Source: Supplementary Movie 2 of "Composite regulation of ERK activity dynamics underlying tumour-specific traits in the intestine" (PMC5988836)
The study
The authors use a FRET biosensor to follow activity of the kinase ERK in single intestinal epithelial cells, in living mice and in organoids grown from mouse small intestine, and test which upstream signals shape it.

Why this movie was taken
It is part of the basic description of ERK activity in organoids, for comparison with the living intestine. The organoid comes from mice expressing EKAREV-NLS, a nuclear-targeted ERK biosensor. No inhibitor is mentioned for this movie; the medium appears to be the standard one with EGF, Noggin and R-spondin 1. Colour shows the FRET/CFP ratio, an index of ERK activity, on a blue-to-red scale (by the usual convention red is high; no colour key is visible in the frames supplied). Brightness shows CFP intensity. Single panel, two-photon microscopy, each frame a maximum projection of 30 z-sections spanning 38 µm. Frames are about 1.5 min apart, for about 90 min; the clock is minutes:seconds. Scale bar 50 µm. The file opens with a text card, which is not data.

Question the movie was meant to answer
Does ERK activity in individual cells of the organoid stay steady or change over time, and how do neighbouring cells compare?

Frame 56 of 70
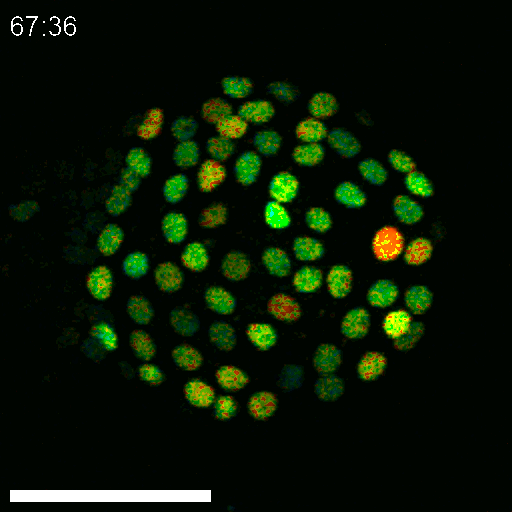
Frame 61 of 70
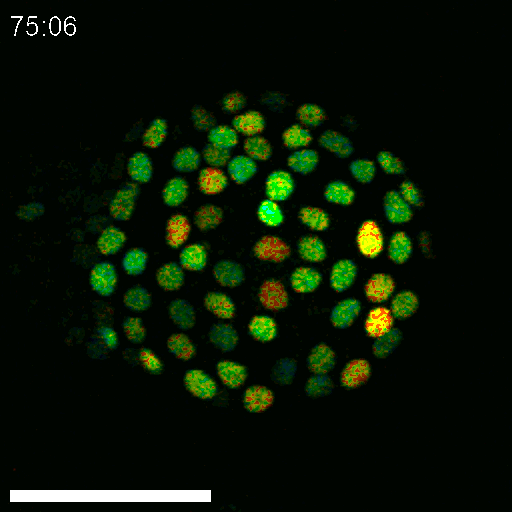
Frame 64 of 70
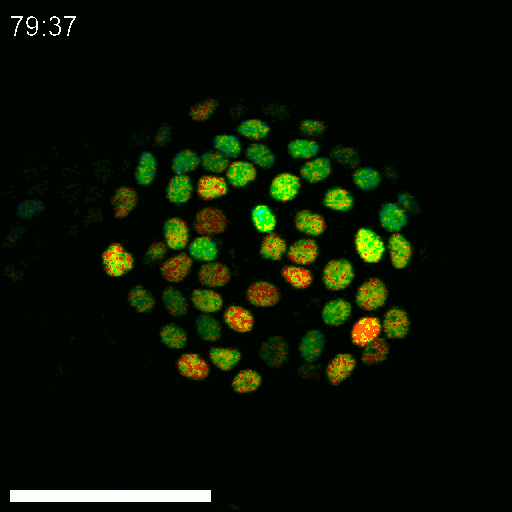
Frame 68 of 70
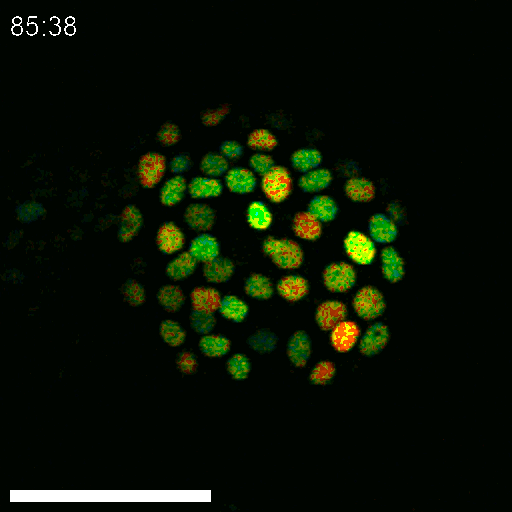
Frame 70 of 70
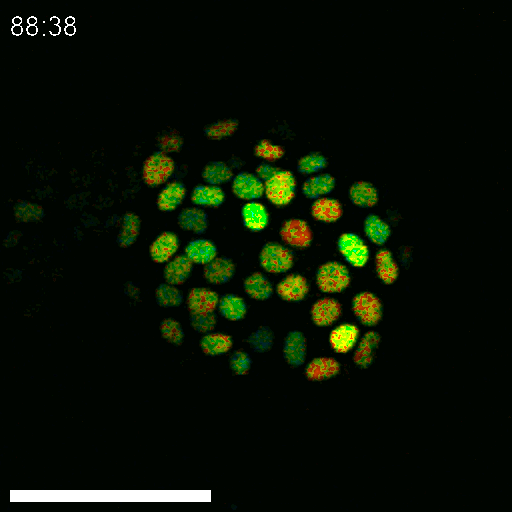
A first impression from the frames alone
Two neighbouring nuclei converge until only one is resolved, inside a local round of ERK activation. Seen: the two nuclei are separate at 76:37 (roughly 12 µm apart), close at 79:37, overlapping at 82:37, one elongated outline at 85:38 and a single outline at 88:38. Surrounding nuclei close by only about 10% over the same time. The distance from this pair to the upper bright cell grows slightly, leaving an unusual gap in a shrinking epithelium. Cells around the site activate at 76:37-79:37. Known: in other epithelia, ERK rises in cells around extruding or dying cells. Inference: one cell may be leaving the layer, or the dome may be folding locally here, and the ERK round may be a response to that rather than spontaneous relay. Simple overlap in the projection is the main alternative.

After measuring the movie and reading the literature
Nucleus slides under its neighbour as organoid shrinks
In the last 12 minutes one pair of neighbouring gut-organoid nuclei really does come together until only one can be seen, but the flattened view of a shrinking dome cannot say whether a cell left the layer, and the ERK activity around it began before the meeting rather than after it.

Nothing in this movie can show whether a cell left the layer: there is no depth, membrane or death marker, and only two frames follow the event. What follows concerns one pair of nuclei in one organoid.

The dome contracts in the closing quarter hour. Tracked nuclei draw together by about 11% between 76 and 89 min, segmented nuclei fall from 61 to 43, and spacing drops to about one nuclear diameter. Within this crowding one pair stands out. P and Q lie 12 µm apart at 76:37, touch by about 81 min and form one round outline by 87 min. Of 100 neighbouring pairs none closes as much. The first reader's description is correct, except that P was ERK-active about 6 min before Q.

The meaning is less clear. The images are maximum-intensity projections, so the brighter of two stacked nuclei should win. P was brighter than Q, yet the merged nucleus is no brighter than Q alone; P must have lost roughly a quarter or more of its displayed signal. It sank, left the imaged volume or lost its sensor. Earlier its nucleus shrank abruptly, the only cell to do so in 1374 interior windows, which favours an active event such as extrusion (compare). But it had just swollen, ended only about 12% below its earlier size, and Q brightened equally. A second interior nucleus is hidden in the same minutes and an earlier occlusion reversed. I put displacement by crowding at 45% and extrusion at 33%; both causes are untested.

The ERK round does not look like an answer to the event. Cell 51 was active first, P at 70:36, about 12 min before overlap, then Q at 76:37 when the pair was farthest apart. Cells within 16 µm rise more than others (p=0.045, post hoc), but 13 of 33 distant cells also rise, P ranks 4th of 28 centres, and the closest cell never activates. Of 44 pulse onsets followed for 18 min, only this one preceded a loss deep inside the dome, and P's own earlier pulse did not. Ordinary pulses or relay suffice.

The source paper's views of this experiment, Fig. 3a-d and Supplementary Fig. 2b, c, show no merging, extrusion or contraction. ERK waves around extruding apoptotic cells are known in human colonic organoid monolayers. If P is extruding, this is one more case of that kind, with ERK activity beforehand. The original z-stack would decide it.

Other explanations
1. P is leaving the layer (live or apoptotic extrusion), about 33%. For: singular convergence, abrupt nuclear shrinkage seen in P alone, later loss of signal; crowded live cells shrink minutes before extruding in MDCK. Against: shrinkage is only about 12% below P's earlier size, Q brightened as much, no debris, fragments or condensed body; nuclear area is not cell volume; no depth data.
2. P entered mitosis and the nuclear sensor dispersed, about 12%. For: compaction then rapid signal loss. Against: no haze in the low-intensity view, no daughters (only two frames), sideways movement first.
3. Same-depth overlap with P unchanged, or tracking/splicing error, about 10% together. Against: the maximum-projection test (which assumes unchanged display scaling); motion continuous in every frame.
Cause of the local ERK round: (a) response to P's disappearance, about 10%: P's onset is 12 min, and Q's 6 min, before overlap. (b) ordinary pulses or relay on a dome-wide crest, about 75%: cell 51 precedes P; three other centres score higher; 13 of 33 distant cells also rise. (c) P's pulse as an early sign of departure, about 15%: its later neighbour rise ranks 2nd of 56 onset records (+0.36, median 0.02), but five of the top six fall in frames 58-62, the crest; P's earlier pulse at frame 21 led to no departure; and of 44 pulse onsets followed for 18 min only P's was followed by loss of a track deep inside the dome, the other 4 endings being at or near the edge.

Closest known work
Nearest: PMC9499537 (opened), human colonic organoid monolayers in which extruding apoptotic cells start radial ERK waves and neighbours move towards them. Same: gut epithelium, ERK rise near a vanishing cell. Different: flat human culture, caspase dye, waves attributed to the dying cell; here neither death nor exit is shown.
PMC7498266 (opened): cells with sustained ERK, and spontaneous deaths, trigger ERK waves in MCF10A neighbours, linked to extrusion. Different: oncogene-driven breast line.
PMC12571905 (opened): crowded live MDCK cells shrink before extrusion; cell volume, no ERK passage found.
PMC11308913 (abstract only): apoptosis-induced ERK waves in MCF10A.
PMC5988836 (source, opened): cell-to-cell ERK propagation in EGF-starved mouse organoids and in vivo.
Left as new: at most one candidate exit in a contracting mouse organoid, with ERK activity before it.

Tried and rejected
Spliced or repeated frames: none. Local ERK round as unique: rejected, rank 4 of 28. ERK pulse as predictor of departure: 1 interior loss in 44 followed onsets. Shrink-and-brighten as specific: shrinkage yes (P only), brightening no (Q equal). Hidden cell 123 as a second ERK-linked exit: it shows only a brief partial rise (-0.21 at frame 66) and its 8 neighbours mostly do not rise (2 of 8 above 0.3), so the ERK pattern does not repeat. Interior track endings: five including P; 20, 21, 24 and 28 are probably tracking breaks in the crowded upper region, not each resolved. Dispersed sensor: not seen. Movies 1 and 3 were not tracked automatically. The colour index is a proxy for the 8-colour display.

